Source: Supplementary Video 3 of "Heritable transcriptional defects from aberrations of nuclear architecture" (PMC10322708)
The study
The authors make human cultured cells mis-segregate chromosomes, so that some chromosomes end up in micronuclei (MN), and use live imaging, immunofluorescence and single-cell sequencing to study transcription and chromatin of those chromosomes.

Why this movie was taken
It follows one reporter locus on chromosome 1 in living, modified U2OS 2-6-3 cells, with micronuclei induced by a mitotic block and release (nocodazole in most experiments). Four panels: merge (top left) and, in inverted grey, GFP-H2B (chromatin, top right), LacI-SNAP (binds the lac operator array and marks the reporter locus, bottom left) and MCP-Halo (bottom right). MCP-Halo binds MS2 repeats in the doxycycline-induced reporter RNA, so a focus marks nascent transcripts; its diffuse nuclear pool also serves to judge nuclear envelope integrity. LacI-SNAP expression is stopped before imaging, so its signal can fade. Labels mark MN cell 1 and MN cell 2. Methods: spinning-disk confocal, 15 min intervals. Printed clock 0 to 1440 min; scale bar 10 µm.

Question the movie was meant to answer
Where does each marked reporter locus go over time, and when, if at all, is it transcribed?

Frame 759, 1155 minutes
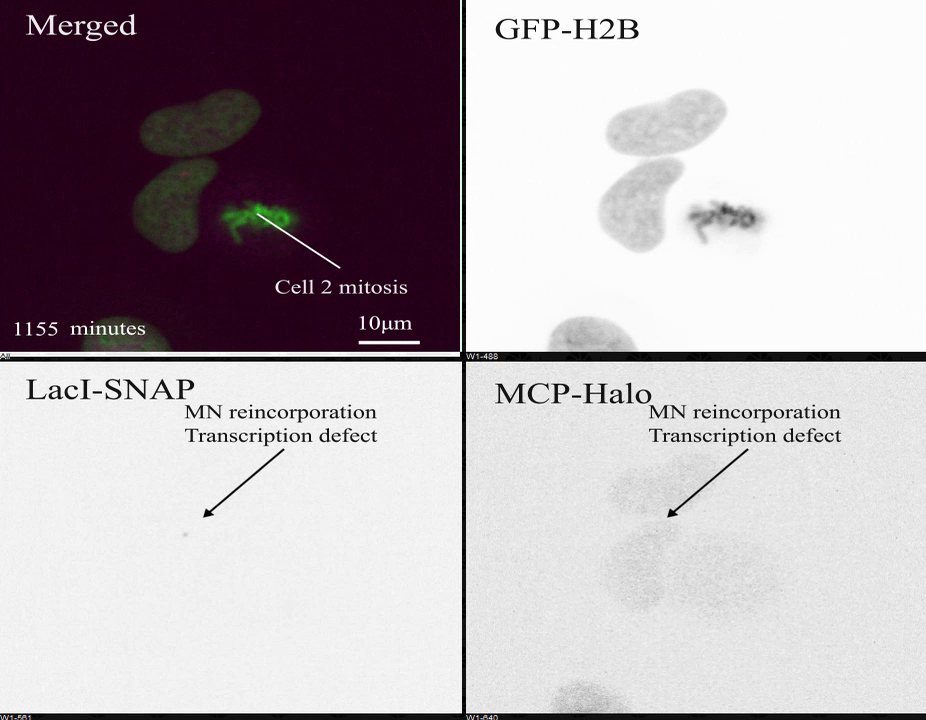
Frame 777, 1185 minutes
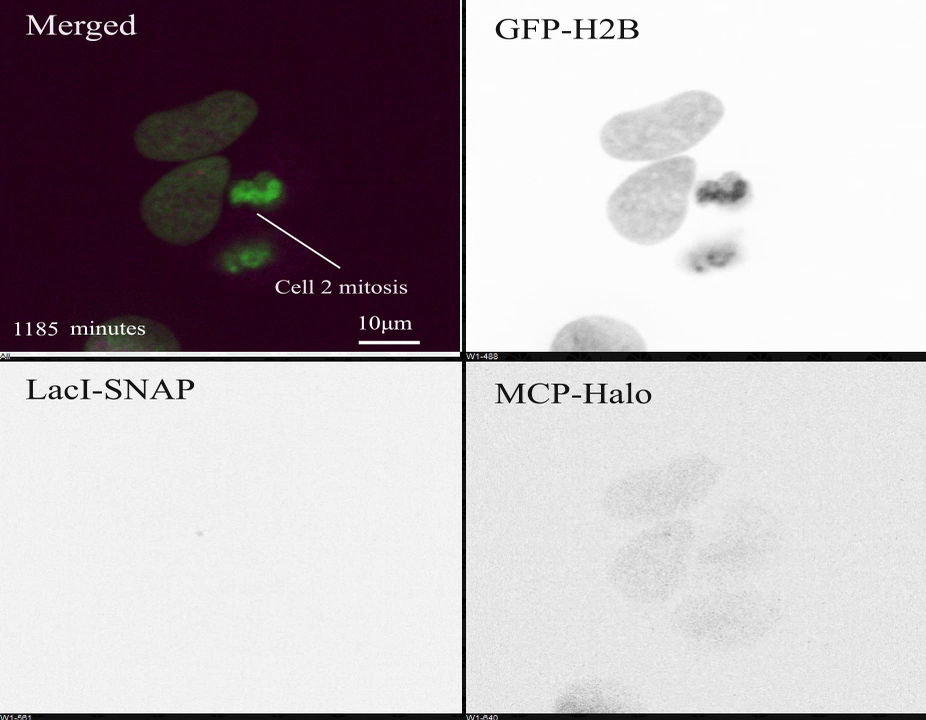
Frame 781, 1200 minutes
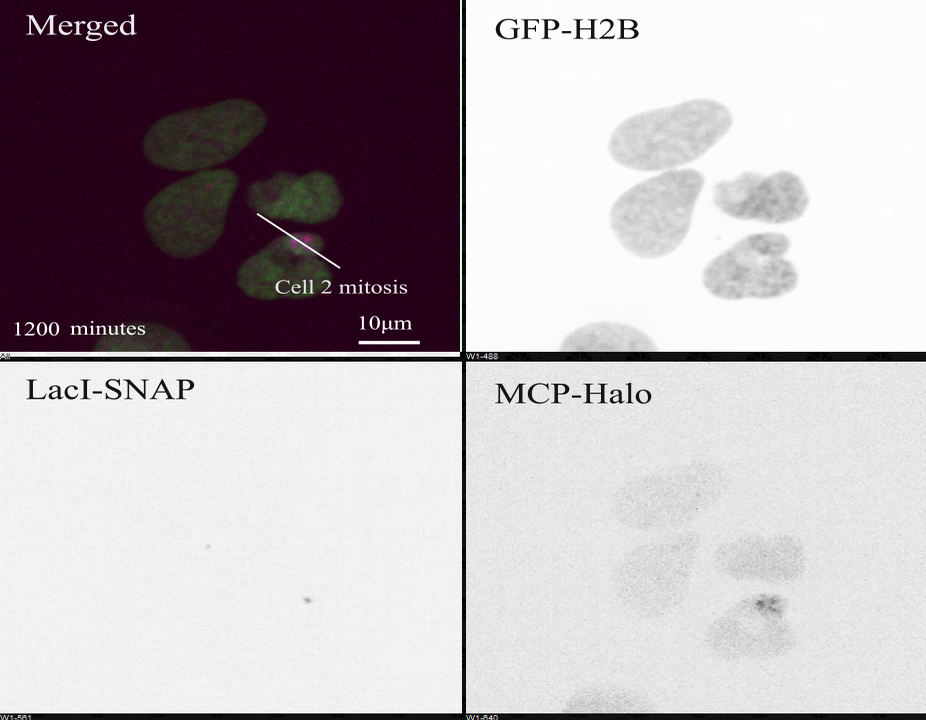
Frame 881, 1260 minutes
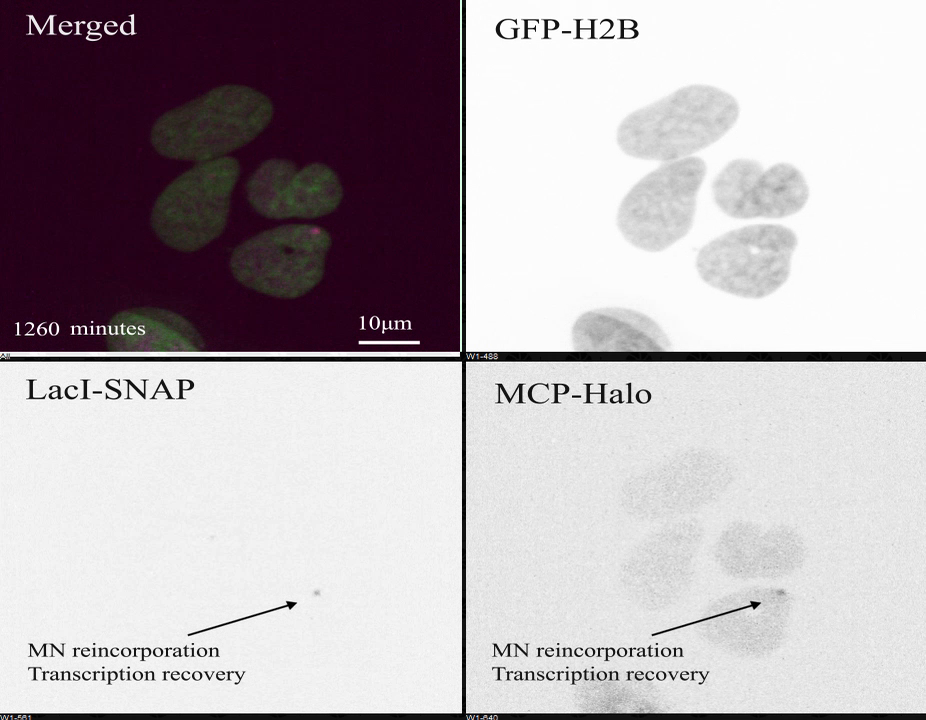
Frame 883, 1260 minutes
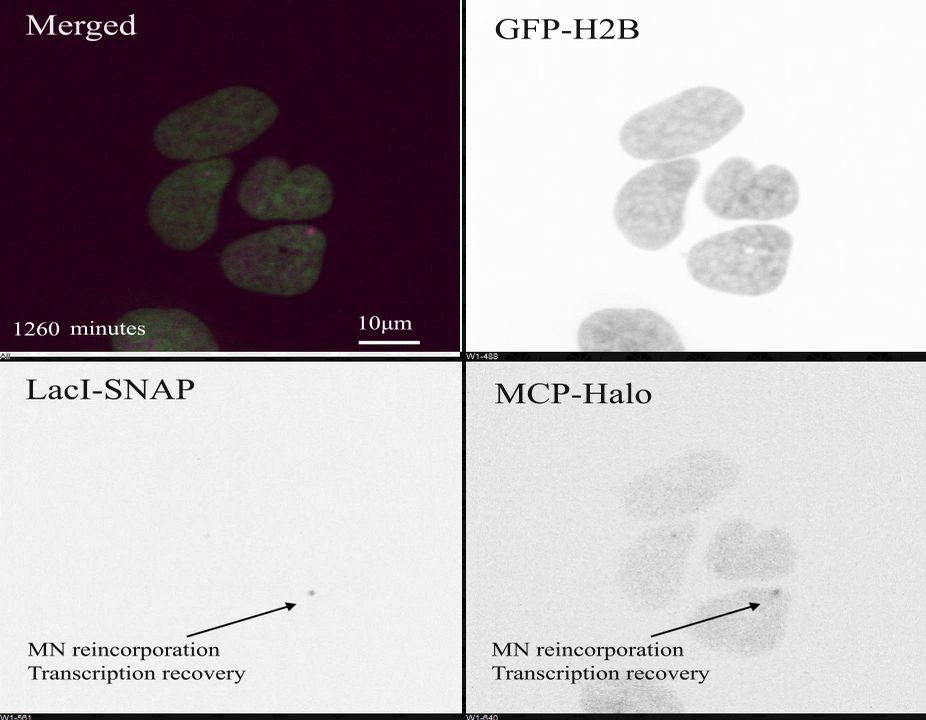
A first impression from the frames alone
A compartment-sized MCP pool appears within one or two exposures of mitotic exit and collapses to one focus a step later. Seen: chromosomes are still two dense masses at 1185 minutes. At 1200 patchy MCP fills a lobe (about 4.6 by 3.6 µm in the notes) around LacI; the next exposure has only a focus of about 1 µm, and the lobe's border then softens. Inference: either a very early burst of transcription, or RNA or excess sensor held in a semi-closed lobe that drained when the lobe merged. The pool resembles that in the intact micronucleus before rupture, so this chromatin may briefly rebuild a micronucleus-like compartment. Such fast, strong output after about 530 minutes in a ruptured micronucleus is unexpected.

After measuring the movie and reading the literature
RNA sensor briefly concentrated around a rejoining chromosome
In one cell, just after division, the lobe of a new nucleus holding a chromosome returned from a broken micronucleus was full of RNA-sensor protein, and one 15-minute frame later the sensor had spread through that nucleus, leaving one small spot at the marked gene.

The deciding tests are missing: no free NLS control in this cell, no membrane marker, no minus-doxycycline control, and no other movie with MCP. What follows is one event, at 1 of 2 reincorporated reporter loci.

Cell 2 carries the reporter chromosome in a micronucleus that loses MCP between frames 427 and 433 and stays dark for hours. The cell divides. In the first exposure with re-formed daughter nuclei (frame 781), the LacI-positive daughter has a dense lobe of clumped MCP: 14.4 µm², mean 52 against 13-15 elsewhere in that nucleus. The next real exposure, frame 861, has one faint focus at LacI. The reader's observation stands, with corrections: the brightest clump is 2.2 µm from LacI, the collapse takes one 15 min step, and onset could be up to 60 min earlier because the locus was out of plane in metaphase and anaphase.

The new measurement is a mass balance. Single-plane MCP in this nucleus stays between 78k and 82k over six exposures. Its main nucleoplasm rises from 15.1 to 19.8 in the collapse step, while the sister stays at 19.7 and 19.6. H2B total is stable. The sensor was most likely redistributed within the nucleus and not bleached or lost from focus. The core mean later drifts down to 15 by frame 897, more than growth alone predicts.

What held the sensor is untested. Clumps, the active focus left behind and the unenriched sister lobe favour MCP on reporter RNA. RFP-NLS is not concentrated in reincorporated lobes in 2 of 2 movies measured (0.37-0.89 of the core), but those are other cells and another fluorophore. The pool resembles the intact micronucleus in area and brightness (14.8 µm², mean 59), and only 1 of 2 intact micronuclei had such a pool. Against a sealed lobe, the H2B cleft is only partial. Free sensor, or a burst whose RNA simply dispersed, remains possible.

In the passages and figures I read, the paper labels this moment recovery and does not describe the pool. Fig. 2g seems to show this field but skips from 36.5 to 40 h. ED Fig. 8 shows that early recovery is normal, and its recovered reporters start near the detection limit with no lobe pool in the one example, so the event may be uncommon. Mitotic-exit spikes are known from fixed cells as spots at alleles (PMC5626720). I found no report of a lobe-wide pool that redistributes in one step.

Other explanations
1. Free NLS sensor concentrated by import into the lobe (about 0.25). For: MCP-Halo carries an NLS; its release would also conserve total. Against: clumps; RFP-NLS not enriched in 2 of 2 measured lobes; sister lobe not enriched. The deciding same-cell control does not exist.

2. Mitotic-exit burst in an open lobe, no barrier; RNA spreads or is degraded and frees MCP (about 0.2). For: spikes lasting under an hour are known (PMC5626720); partial H2B cleft; conservation fits freed MCP as well as moved RNA. Against: this daughter's main nucleoplasm was below its sister's (15.1 vs 19.7) until the collapse, and the brightest clump is 2.2 µm from the locus. Neither excludes it, since binding in the lobe would also deplete the rest.

3. Focus, bleaching, display or splice artefact (about 0.05). Against: stable H2B total and sister, LacI down only 13%, the hold is one repeated exposure. All values are single-plane display intensities from compressed video.

4. Old RNA carried over from the micronucleus (about 0.05). For: similar size and brightness to MN 2. Against: MCP at MN 2 fell to background by frame 433 and stayed there for hours; no clear MCP focus at LacI in prometaphase (by eye).

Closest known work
NEAREST OPENED: PMC5626720 (passages). smRNA FISH shows transcription spikes on mitotic exit, visible 40 min after metaphase and lasting under an hour. Same window and brevity; differs in showing nascent spots at alleles in fixed ordinary cells, with no compartment and no micronucleus.

PMC10322708 (source; opened in passages): same movie. Reports recovery of reporter foci after reincorporation and variable MCP accumulation in intact micronuclei; does not, in what I read, describe the pool.

PMC6051344 (abstract only): fate of chromatids from micronuclei; no RNA reporter in the abstract.

PMC5814256 (opening only): lagging chromatin assembles lamin A/C but lacks nuclear pores; relevant to a poorly exchanging lobe; no RNA or MCP mentioned.

PMC8776997 (opening only): lacO plasmid enters the nucleus by envelope re-formation at telophase; similar tool and time, different object.

LEFT AS NEW: one event in which a sensor pool limited to a reincorporating micronuclear lobe redistributes through that nucleus in one step. My searches found no report of it. The 2-6-3 post-mitotic 'gene bookmarking' paper that I recalled was not returned and is unchecked.

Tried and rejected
Held-frame artefact: rejected as a cause; it only stretches the display.
Focal loss: rejected as the main cause by H2B total, LacI and sister.
Reader's claim that output is unexpectedly early: weakened, since controls in ED Fig. 8 also rise soon after mitosis.
Reader's 15 min onset: weakened, since the locus was out of plane in metaphase and anaphase.
General rule that small nuclear compartments concentrate the sensor: not supported; MN 1 did not.
General rule that reincorporated loci make a pool: not supported; 1 of 2 here.
First RFP-NLS measurement in Video 5 picked the wrong nucleus and late Video 6 cores were wrong; redone with fixed positions.
Videos 1 and 2 have too low magnification for lobe ratios; Video 4 was viewed, not measured.
Nucleus segmentation merged neighbours or split the daughter in some exposures: its sums for the daughter range from 37k to 81k and were discarded. Whole-nucleus totals come; only core means from a check are used.

